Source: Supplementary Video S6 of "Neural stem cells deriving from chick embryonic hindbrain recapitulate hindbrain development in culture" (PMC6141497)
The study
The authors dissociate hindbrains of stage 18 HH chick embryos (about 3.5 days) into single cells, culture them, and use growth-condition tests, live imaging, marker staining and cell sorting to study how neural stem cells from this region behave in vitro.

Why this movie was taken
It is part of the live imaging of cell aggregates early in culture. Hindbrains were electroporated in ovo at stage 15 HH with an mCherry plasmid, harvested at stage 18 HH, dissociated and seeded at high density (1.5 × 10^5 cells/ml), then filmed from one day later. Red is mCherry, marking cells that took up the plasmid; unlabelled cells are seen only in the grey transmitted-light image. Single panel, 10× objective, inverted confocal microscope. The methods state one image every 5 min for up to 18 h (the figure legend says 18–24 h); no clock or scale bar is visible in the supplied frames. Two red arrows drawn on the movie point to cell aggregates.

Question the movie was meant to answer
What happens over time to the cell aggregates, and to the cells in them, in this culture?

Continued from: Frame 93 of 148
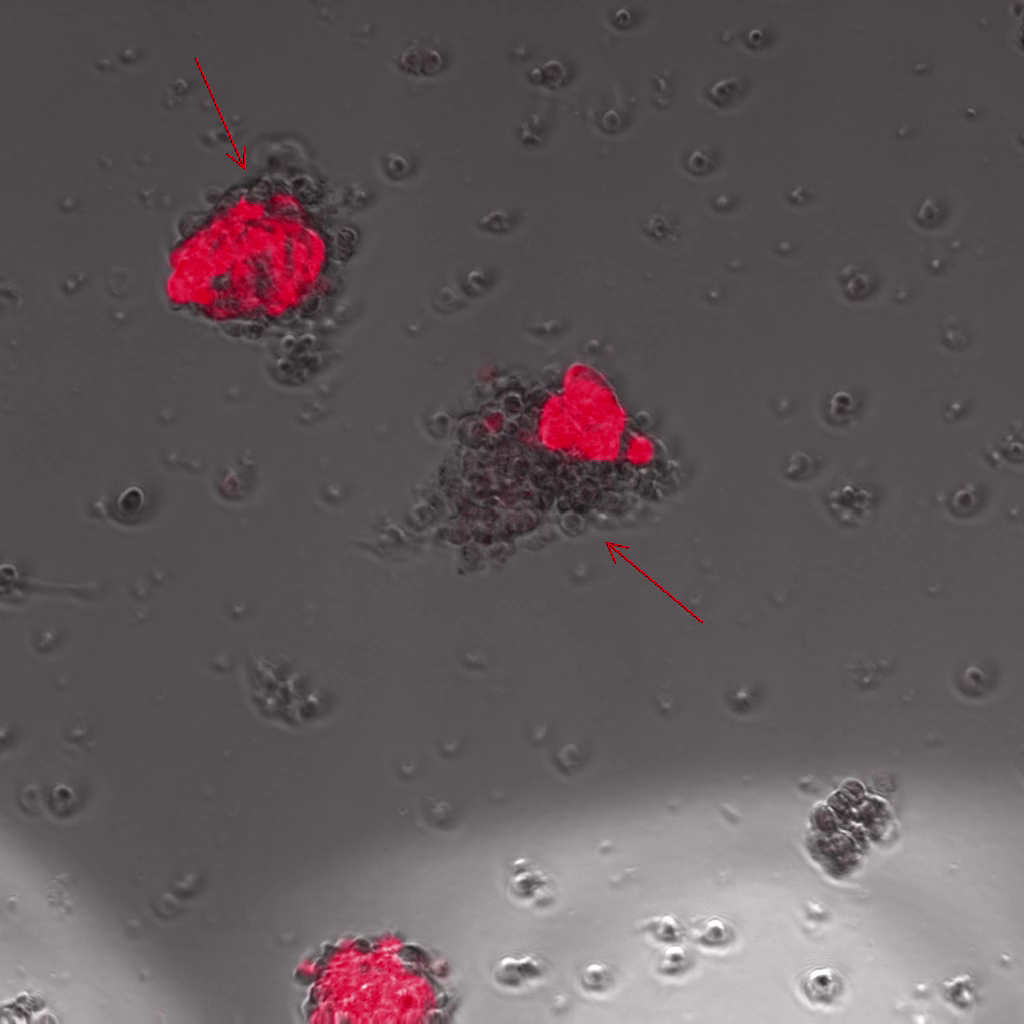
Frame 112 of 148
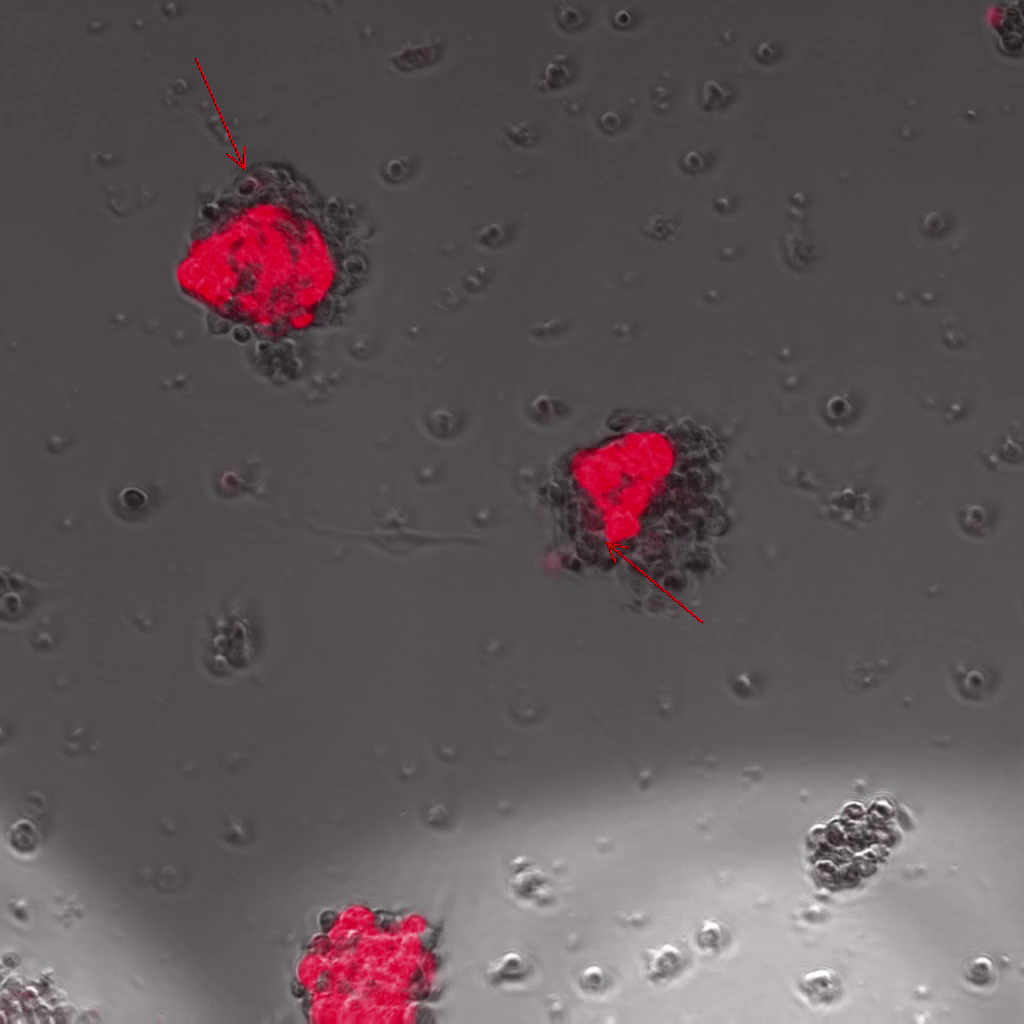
The lower composite comes off its last visible tether and leaves a cell behind. The trailing cells at the chain's tip resolve into at least one flat, spindle-shaped cell that stays put as the mass pulls away within the first half hour, so here substrate grip beat cell-cell adhesion. The freed cell's processes are shortest soon after release, then lengthen at both ends. That looks like active outgrowth, but without a marker it could be a young neuron, a glial-like progenitor or a mesenchymal cell.

Once released, the mass turns by roughly a quarter-circle and shifts away, mostly within about 50 minutes, then slows. Its outline shrinks by nearly a fifth within 15 minutes, during the fastest part of the turn, and then stays at that size. So abrupt a change is probably a roll onto a narrower side at least as much as compaction. The mCherry patch turns with it and takes in its small satellite, perhaps partly through tilt, but keeps a sharp border.

The upper aggregate only rocks. The shed clump stays at its edge throughout, which makes reattachment more plausible but still unproven. The small cluster tightens from lobed to oval without new processes.

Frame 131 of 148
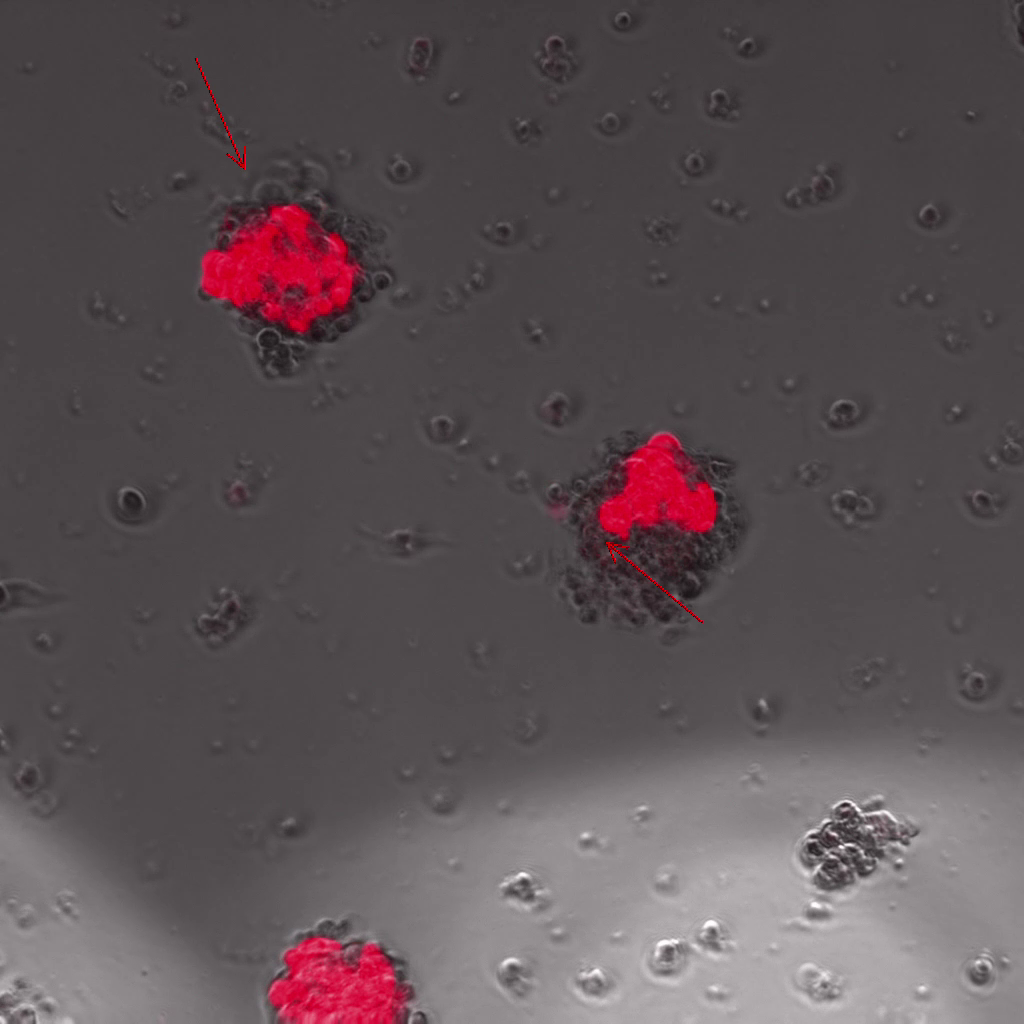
The freed spindle cell is still remodelling rather than steadily elongating. It stays long and bipolar for about 20 minutes, then withdraws almost completely within 10 to a rounded body with one short process, and later extends thin processes from both ends again, shorter than before. Weakened adhesion and contraction, followed by renewed protrusion, would explain this. Mitotic rounding seems less likely, since no daughter cells appear.

The lower composite swings back: it reverses its last turn by roughly as much, about 60 to 80 degrees, fastest midway, and its pale mCherry cell is carried round with the edge. An untethered body rocking to and fro fits passive motion better than cells driving a sustained rotation. The bright mCherry domain goes from a wedge to three lobes but keeps a sharp border; tilt or local rearrangement could reshape it, and broad mixing is still not evident. The mass keeps about the same size and roundness, with loose unlabelled cells at its margin.

The upper aggregate shifts slightly while the shed clump stays put, which weakens the case for firm reattachment. The small cluster loosens from an oval into lobes with a pointed edge, probably through renewed spreading at that edge.

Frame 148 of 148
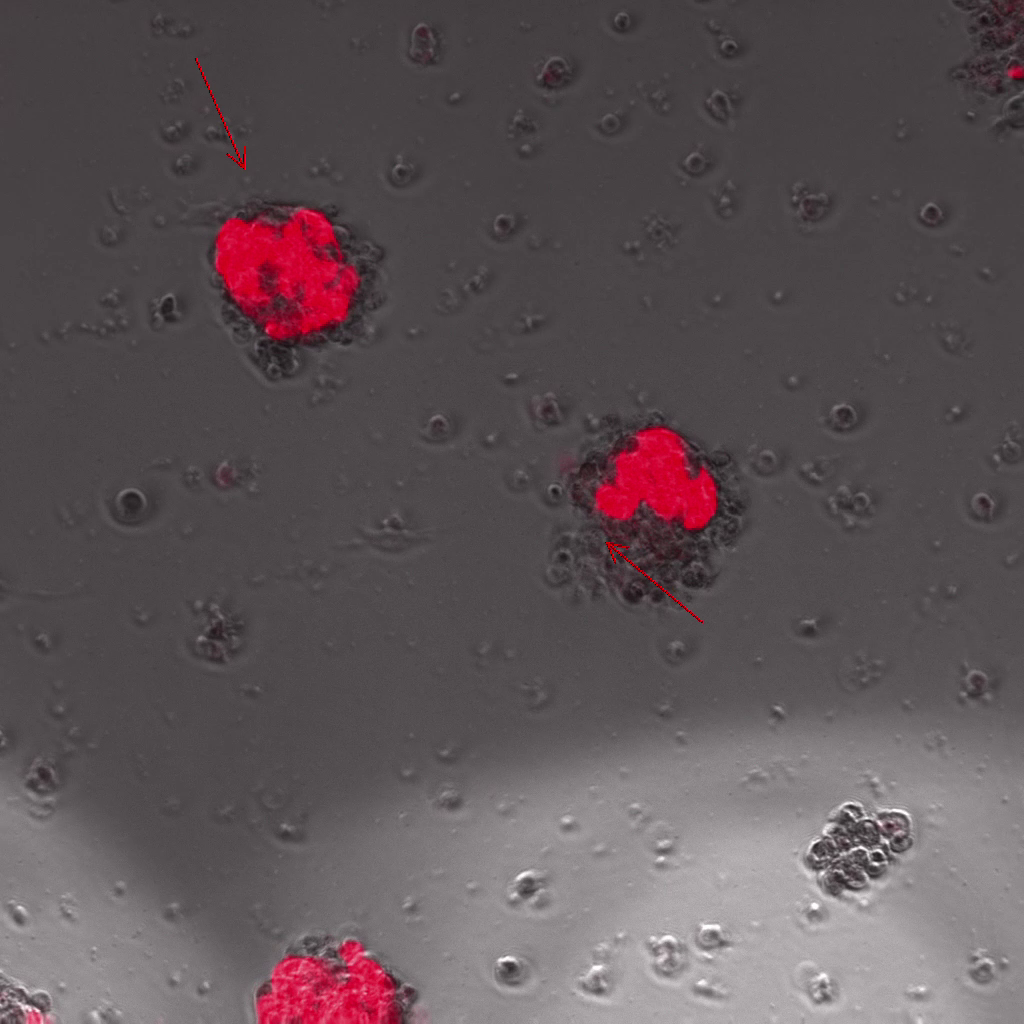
The lower composite has largely stopped changing. Over about 85 minutes it mostly rocks, its left mCherry lobe jutting out midway and then tucking back, and its outline becomes no smaller. The mCherry lobes keep their border, so fused groups still show little mixing. Some unlabelled cells stay loosely beside the mass as it rocks, probably held by the dish or weakly adhesive.

The upper aggregate does still tighten: its outline shrinks by about a tenth and rounds up, and its mCherry domain rounds too as a protruding lobe tucks in and the unlabelled cap thins, through compaction or tilt. It also seems to lose a single unlabelled cell from its flank, which moves away and becomes irregular in outline; whether that cell is dying is not shown. The shed clump remains at the edge.

The spindle cell reaches its greatest length of this interval late, then looks shorter and fainter without moving far, suggesting repeated probing, though focus may contribute. The small cluster's pointed edge rounds off, so that spreading was brief.

A mostly unlabelled aggregate at the field's edge drifts further into view. Over the roughly 12-hour movie, neighbouring clusters join and compact, with some shedding, but the two arrowed aggregates never merge. Growth by division is not demonstrated.

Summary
Dissociated hindbrain cells remake tissue-like aggregates through competition between cell-cell adhesion, probably cadherin-based with cortical tension, and grip on the dish. At 5 min per frame, the movie spans about 12 h. It opens with ragged clusters and a mosaic of mCherry-positive and unlabelled cells. Within the first half hour the oval and mCherry-rich clusters join; their junction later thins and re-broadens. By 2.4 h the upper mass has folded its unlabelled arm in and closed its gap; at about 2.6 h its mCherry-bearing arm folds beneath the body within 15 min, and at about 3.4 h it sheds a clump. The lower composite swings loosely at its joints, then fills its notches between about 5 and 7.7 h. At about 8 h it comes off its tether, leaving a spindle-shaped cell that repeatedly extends and retracts; it then turns a quarter-circle and later swings back. By 12 h both arrowed aggregates are rounded, with bright, nearly continuous mCherry domains and looser unlabelled margins. Much of the turning and swinging is probably passive, and tilt exaggerates some shape changes. In related cultures most such cells form floating spheres (PMC10911165), which would let loosely held ones swing.

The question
The aggregates become rounder and more compact, and adjoining clusters fuse, while some cells or groups are left behind. The movie answers this clearly for shape: compare frames 1, 30, 33 and 148 for the upper aggregate, whose projected outline halves, and frames 57, 93, 100 and 148 for the lower composite, which ends at roughly two-thirds of its joined size. The shrinkage comes in steps, as arms fold in or the mass rolls, more than as a smooth contraction, and the lower one stops shrinking after about 8.3 h. The two arrowed aggregates never merge. For the cells inside, the answer is partial: in the upper aggregate mCherry cells go from scattered to one dense domain, largely because a labelled arm folds onto the body; in the lower one they start clustered and stay so, with a sharp border. Single cells cannot be followed, so sorting, compaction and overlap are not separated. The movie does not show whether the cells divide, die, differentiate or remain stem cells, nor whether aggregates grow by proliferation.

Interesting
1. mCherry cells become nearly continuous domains, beside or ringed by unlabelled cells. Folding explains much of this in the upper aggregate, and shared origin is plausible because electroporation can label one side of the neuroepithelium. Brightening also contributes: the area above a fixed mCherry threshold grows almost threefold in the upper aggregate while its outline halves, and the brightest cells are saturated from the start. Fluorescent protein build-up, display scaling and overlap are not separated. Confidence in sorting is low. Test with unsaturated confocal stacks, nuclear tracking, and mixed cells carrying two control plasmids.

2. The small lower-right cluster runs against the trend. It forms smooth lobes, then breaks up within about 10 min near 5.2 h into separate rounded cells, and ends as a tight but berry-like group (frames 1, 60, 64, 148). In other cell types a berry-like surface goes with reduced cortical myosin tension (PMC10403547). Weakened adhesion, loss of grip on the dish or declining health could also explain it. The change is fairly certain, its cause is not. Test N-cadherin, myosin activity and viability staining.

3. That cluster is pulled almost into contact with a distant cell along a taut process that becomes a short row of cells. At about 6.4 h the row parts from the cluster and leaves with the partner, and both sides recoil (frames 57, 74, 77 to 80). Tension in the link is well supported; active contraction as its source is moderate confidence. Laser-cut the process or inhibit myosin II, and stain for neuronal markers.

